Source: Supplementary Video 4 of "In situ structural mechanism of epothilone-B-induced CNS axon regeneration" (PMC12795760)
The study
The authors grow pieces of thalamus from embryonic day 15.5 mouse brains, cut the outgrown axons with a fine glass needle after 6-9 days in culture, at least 250 µm from the centre of the explant, and examine the cut axons by light and electron microscopy. The main drug tested is epothilone B; Taxol is another drug that stabilises microtubules.

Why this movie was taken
It is the comparison experiment in which cut axons are given 1 nM Taxol instead of epothilone B. No fluorescent marker is mentioned for it; the image is a single greyscale transmitted-light panel, probably differential interference contrast as in a related figure (not stated for this movie). The printed clock runs from 0 to 360 min; the frame interval is not stated. Scale bar 20 µm. White asterisks were added by the authors; in a related figure an asterisk marks the axon tip at the time of cutting. The thick bright diagonal structure at lower right is not identified in the paper.

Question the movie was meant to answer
How does a cut axon behave over the hours after injury in 1 nM Taxol?

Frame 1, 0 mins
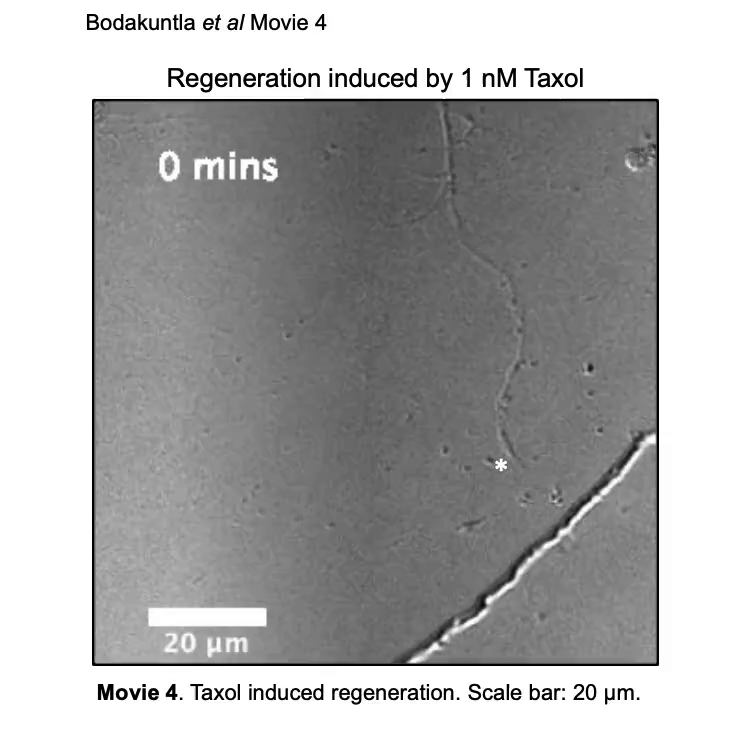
The thalamic axon here is a long, thin process cut off from its far end but presumably still joined to its cell body in the explant, outside the field. Its shaft normally rests on bundled microtubules, which hold its shape and carry motor-driven cargo, while at a growing tip dynamic microtubules push into an actin-rich growth cone. Cutting opens the membrane, and in other neurons the calcium that enters breaks down microtubules and actin near the wound before the membrane reseals. The stump must then rebuild a growth cone, or it stalls, often as a swollen retraction bulb with disordered microtubules. Taxol binds β-tubulin inside the microtubule and slows its disassembly; the experiment asks whether 1 nM lets the stump regrow.

At clock zero the axon runs about 70 µm into the field and tapers to a faint end beside the asterisk, probably the cut site. The tip shows neither a spread growth cone nor a bulb, so the axon has not visibly committed to regrowth or to stalling. Its shaft is continuous, with slight irregularities and fine side processes nearer the presumed cell-body side. Specks beyond the tip may be remnants of the severed segment, and the thick diagonal line may be a needle score in the substrate, but neither can be confirmed.

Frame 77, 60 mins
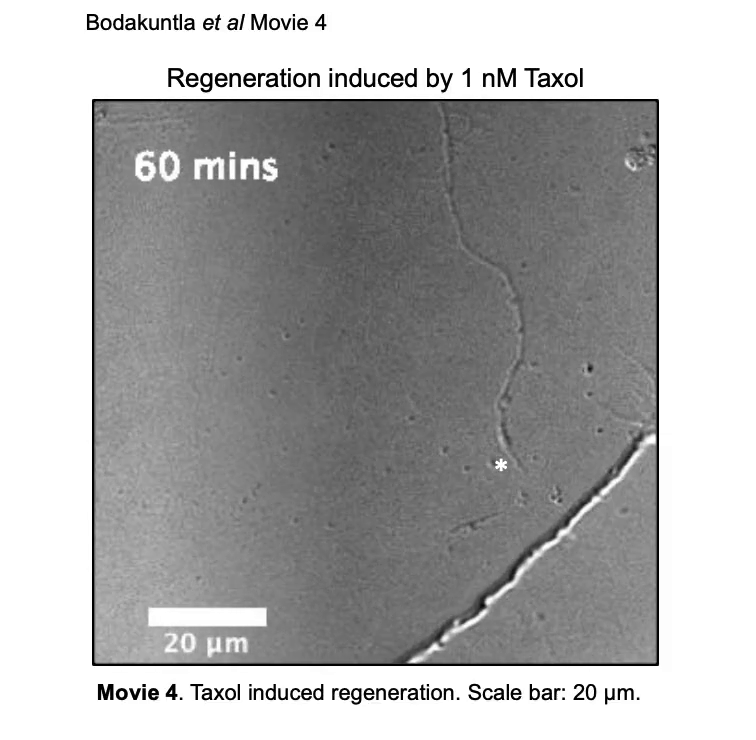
The cut axon holds its position through the first hour without regrowing: its tip stays within a few micrometres of the asterisk, with no broad growth cone and no large bulb. The shaft neither breaks into beads nor dies back, so its microtubule core has probably survived the injury, though an axon resisting dieback without Taxol could look the same. The stump is not inert. The fine side processes on the shaft nearer the presumed cell body withdraw over roughly the first half hour, leaving a smoother axon. They were probably actin-based filopodia or thin branches lacking stable microtubule support.

Other structures are motile too. From about 20 minutes, a process with fine, splayed extensions enters beside the thick diagonal structure, reaches toward the cut axon by 40 minutes, then changes shape and partly withdraws. It is probably another neuron's growth cone probing with filopodia. The small fragment beyond the tip also lengthens with thin extensions, so it is probably living neurite material rather than inert debris.

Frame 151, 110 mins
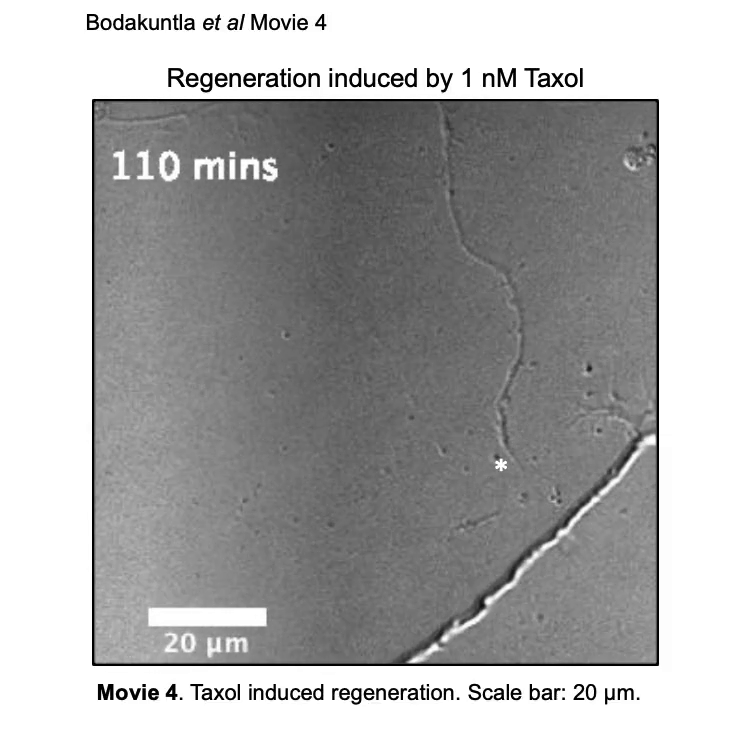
The cut axon remains stalled but not inert: through 110 minutes its tip stays close to the asterisk, without sustained advance, a spread growth cone or a large retraction bulb. Its shaft keeps the same path and calibre, so a microtubule core probably still supports it. The last few micrometres are less stable. At 80-90 minutes the full-calibre part ends about 4 µm further back, leaving a fine thread to the old end, and at 110 a fainter thread runs about 4 µm beyond it. The tip is probably probing with actin-based filopodia that lack lasting microtubule support, while a resealed stump rebuilds its cytoskeleton out of view.

The neighbouring process beside the thick diagonal structure is far more active. It repeatedly extends and withdraws branched, finger-like protrusions, and by 100-110 minutes sturdier branches reach toward the cut axon without touching it. Its likely growth cone can therefore still remodel its actin, so if it shares the bath, 1 nM Taxol is not generally blocking motility; the stall is more likely local to the injured tip. The fragment beyond the stump persists without further net growth, weakening the earlier suggestion that it is living.

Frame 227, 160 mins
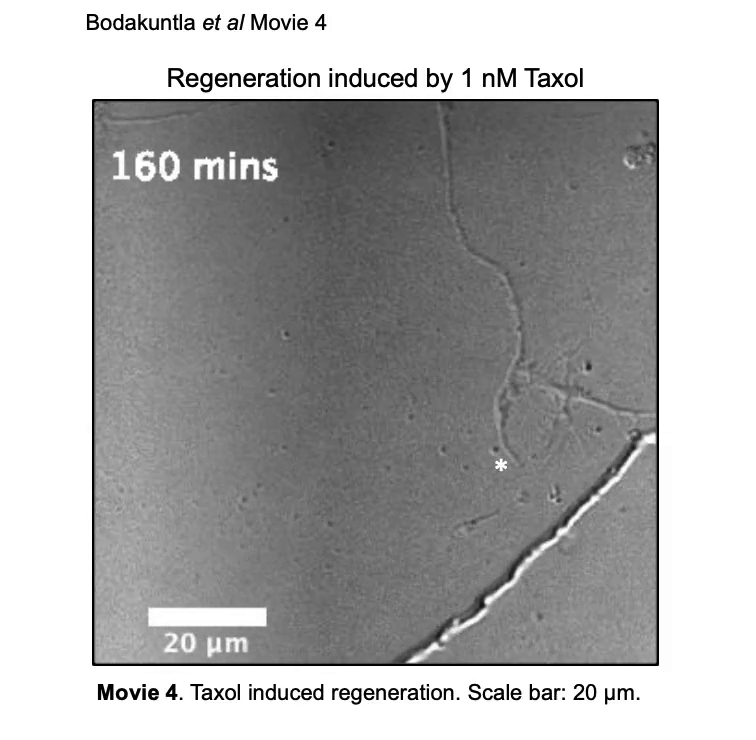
The cut axon remains stalled at its tip, while the neighbouring neurite grows across and reaches it. Between 110 and 130 minutes the neighbour's growth cone fans out and then gathers into a compact end, with little net gain. After 140 minutes it throws out long, finger-like branches, and by 150-160 minutes a leading branch meets the cut axon's shaft about 15-18 µm behind the tip, close to a short spur the axon has carried since clock zero. Lower branches point toward the injured tip without yet joining it. Behind the leading branch a straighter shaft forms, as expected when microtubules invade and stabilise an actin-rich protrusion. Growth cones elsewhere commonly adhere to and follow other axons, but this image cannot distinguish adhesion from crossing.

The injured tip still ends beside the asterisk, with no growth cone or large bulb. The stretch between contact and tip keeps its calibre, so there is no sign that the contact has brought in material or set off growth. The contact does complicate later readings: new growth here could belong to either neurite.

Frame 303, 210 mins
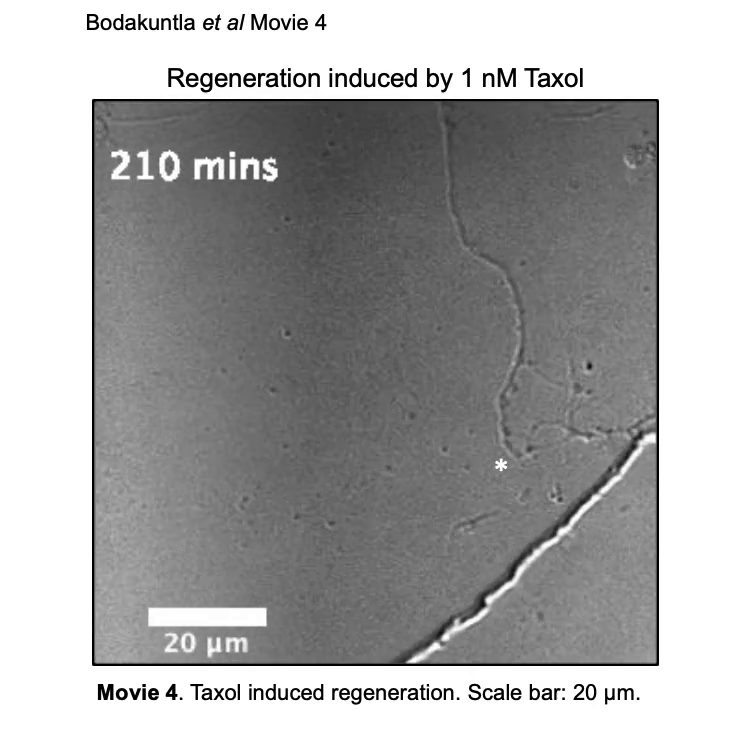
The neighbouring neurite loosens its hold on the cut axon's shaft and takes hold of the injured tip instead, while that tip makes no net advance. By 180 minutes its thick leading branch has pulled back about 8 µm to a blunt end, so microtubules, if they had entered it as I suggested, did not stabilise it for long. A thin strand still reaches the axon at the old contact, probably a retraction fibre; this favours adhesion over simple crossing. A lower branch comes within a few micrometres of the tip at 170 minutes, and from 180 to 200 a strand joins it to the neighbour. At 180-190 the axon's end bends toward that strand, as adhesion under tension would do. By 210 the strand is no longer continuous, the neighbour has a new thick shaft on a lower course, and the tip ends in a small hook.

Fine threads also spread from the joined tip at 180-200 minutes, one about 5 µm straight ahead at 190, but none is clear by 210. They could be the stump's filopodia or the neighbour's branches crossing over, so regrowth is not established. Over three hours after cutting, the stump has neither died back nor formed a large bulb.

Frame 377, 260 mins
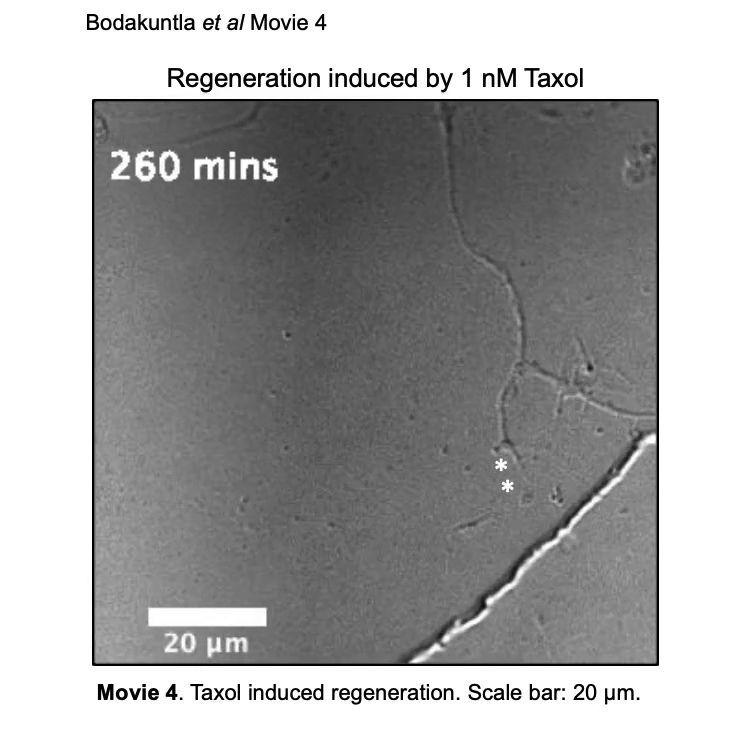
The cut axon probably sends out a fine process beyond the cut and then loses it, so by 260 minutes it is back at about its starting length. At 230-240 minutes a thread runs about 7 µm ahead of the injured end, in line with the shaft at 240, and the second asterisk, added at 230, presumably marks it. It is probably an actin-based protrusion of the stump, but the neighbour's branches touch the tip then and could supply it. Other fine processes spread about 10 µm to the far side at 230. Nearly all are gone by 250, as expected of protrusions without lasting microtubule support.

What remains is a small fork. At 260 one arm reaches about 5 µm past the branch point, only to the original end, so there is no net gain. The short arm ends in a bead like one that lay beside the tip until 160 minutes, and may be an attachment to it rather than a branch.

The neighbour's growth cone fans out at the tip and detaches by 250 minutes, leaving a strand about 6 µm long on the stump. By 260 it reaches the shaft again near its old contact. Its straight new course suggests tension on a renewed adhesion.

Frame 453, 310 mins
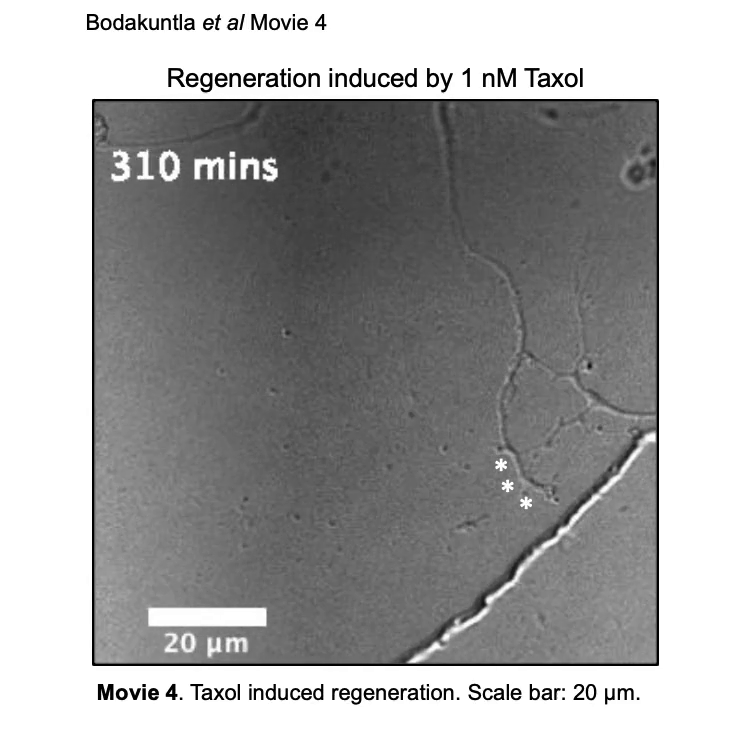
The cut axon is now probably regrowing: it sends out a thin process that thickens into a continuous segment instead of withdrawing. Until 270 minutes there is little to see beyond the fork. At 280 a thin thread runs past the second asterisk and on toward a speck that was already there. By 290 its first part has thickened to nearly shaft calibre with fine filopodia at its front, and the third asterisk appears; by 300 the next part follows, and by 310 the segment reaches the speck. It has gained about 8 µm beyond the original end in roughly 30 minutes, although the speck makes the exact end hard to define. A thin protrusion that thickens from its base outward is what microtubules and membrane following an actin-based protrusion would produce, with Taxol perhaps helping those microtubules persist. Without an untreated axon here, that remains a guess.

The neighbour's branches touch the old injured end around 280-300 minutes, but by 310 the nearest sturdy branch stops a few micrometres short, while the new segment stays joined to the stump. This supports the stump as its owner. The neighbour's link to the shaft thins again as it extends other branches, so that adhesion remains unstable.

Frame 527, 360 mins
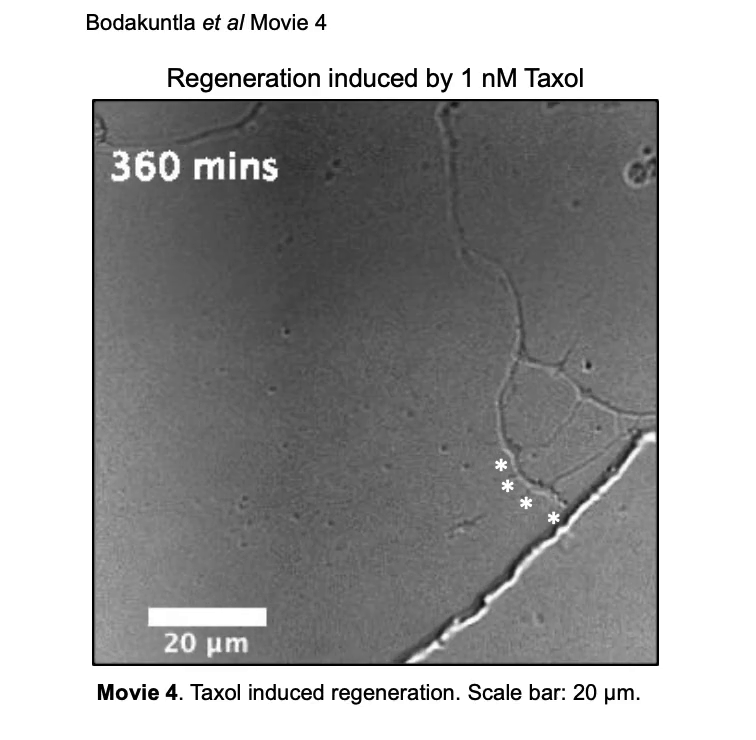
The cut axon keeps its regrown segment and ends the movie probably regenerating, though slowly. Its new process, still continuous with the stump, stays near the speck at 320-340 minutes and then gains another 2-3 µm by 360, stopping just short of the thick diagonal structure; the fourth asterisk, added at 350, presumably marks this tip. Net regrowth is roughly 11 µm beyond the original end in six hours, nearly all after 270 minutes, and no broad growth cone or retraction bulb forms. The long delay fits a stump that first had to rebuild a tip, with the lasting segment probably holding microtubules. One axon without an untreated partner cannot show that Taxol caused this.

The neighbour spreads a branched growth cone by 320 minutes, largely collapses its link to the shaft by 330, then re-forms it. By 360 minutes that link is thicker, and thin, straight strands also reach the old stump end and the new segment, suggesting adhesion under tension. These contacts could help anchor or pull the new growth, so it may not be wholly the axon's own work.

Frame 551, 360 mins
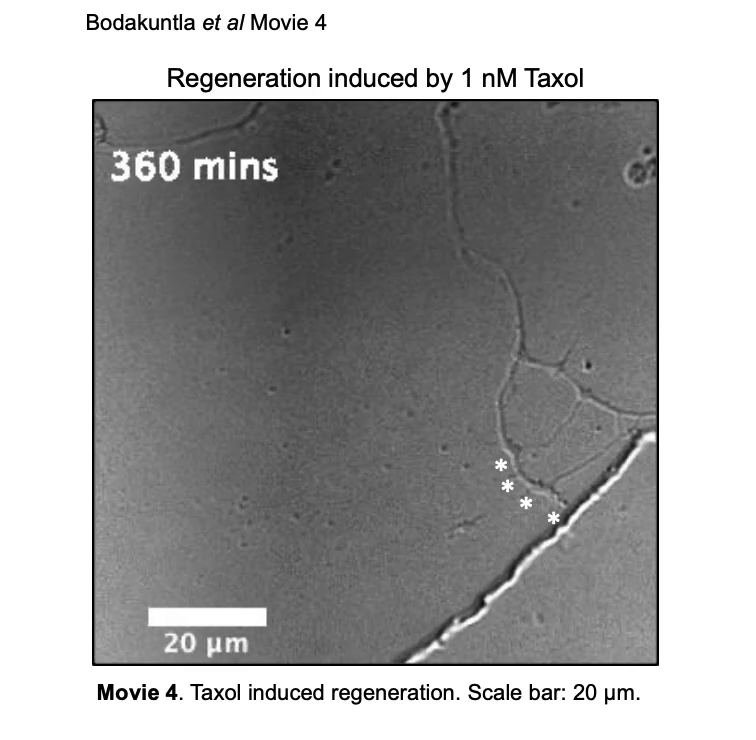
The cut axon and its neighbour show no further change, because the clock still reads 360 minutes and this is the same moment held on screen. The regrown segment, its end beside the thick diagonal structure and the neighbour's strands are all exactly as before, so this stillness is not evidence that growth has stopped or that the contacts have become stable.

The movie therefore ends with the stump extended but its fate open. The axon could have continued past the diagonal structure, turned along it or stalled there. The movie shows that a cut axon in 1 nM Taxol can survive a long pause and then probably extend slowly. Whether Taxol-stabilised microtubules drove that extension would need untreated cut axons and a microtubule label to test.

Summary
A severed axon must reseal, rebuild an actin-based tip and extend microtubules into it. Taxol slows microtubule disassembly, which could favour that last step, but no cytoskeleton is labelled here.

The cut axon first pauses. Over about 30 minutes it loses fine side processes well behind the cut, yet its shaft stays intact and its tip stays near the first asterisk, without dieback or a large bulb. The tip is not inert: fine threads appear ahead of it at 110, 180-200 and 230-240 minutes and withdraw. Meanwhile a neighbouring growth cone reaches the shaft about 15-18 µm behind the tip by 150-160 minutes, is joined to the tip itself by a strand from 180 to 200, touches it again at 220-240, and re-forms its link to the shaft by 260.

Lasting growth probably starts at about 280 minutes, when a thin process runs ahead of the stump and then thickens from its base outward. It gains about 8 µm by 310 and ends beside the diagonal structure at 360. Net gain is roughly 11 µm, without a broad growth cone. The lasting segment probably contains microtubules. By the end, the neighbour's strands touch the shaft and probably the new segment.

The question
The movie answers the question partly. In 1 nM Taxol, this cut axon survives, makes no lasting gain for more than four hours and then probably regrows slowly. The frames at 0, 110, 210 and 260 minutes show the pause, 280-310 show the new segment forming on the stump, and 360 shows its furthest position. Ownership of the earlier threads is uncertain, because the neighbour's branches meet the tip at 180-240 minutes and again at 280-300.

The movie does not show that Taxol induced the regrowth, despite its title, because it contains one axon and no untreated control. In the paper's comparison movie, untreated cut axons also stay within a few micrometres of their ends for the 30 minutes shown, some with swollen tips, so the early lack of dieback is not evidence of a drug effect. One axon shown in 1 nM epothilone B adds about 10 µm within 40 minutes, much sooner than here. In cultured cortical neurons, responses to cutting unfold over several hours without either drug (PMC5779230), so the delay need not be due to Taxol. The movie also cannot show whether growth would continue after six hours.

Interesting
First, the stump makes lasting growth only after the neighbour has touched its tip, about 100 minutes after the first joining strand. Contact could supply adhesion, tension or a local signal, or the timing could be chance. My confidence is low. Compare isolated and contacted stumps, and detach the neighbour with a laser before growth begins.

Second, side processes roughly 50 µm behind the cut disappear within about 30 minutes, although the shaft survives. An injury signal, perhaps calcium, may have spread back and dismantled actin there; ordinary turnover could look the same. I am confident of the loss, not the cause. Image calcium and actin reporters during cutting, with uncut axons as controls.

Third, the thread at 230-240 minutes is lost, while the one at 280 thickens within about 20 minutes and stays. The difference may be whether microtubules enter before the actin protrusion withdraws, or whether the thread adheres. I am confident of the sequence, less so that the earlier thread belonged to the stump. Label the cut axon's membrane and its growing microtubule ends, and ask whether entry predicts which threads survive, with and without Taxol.

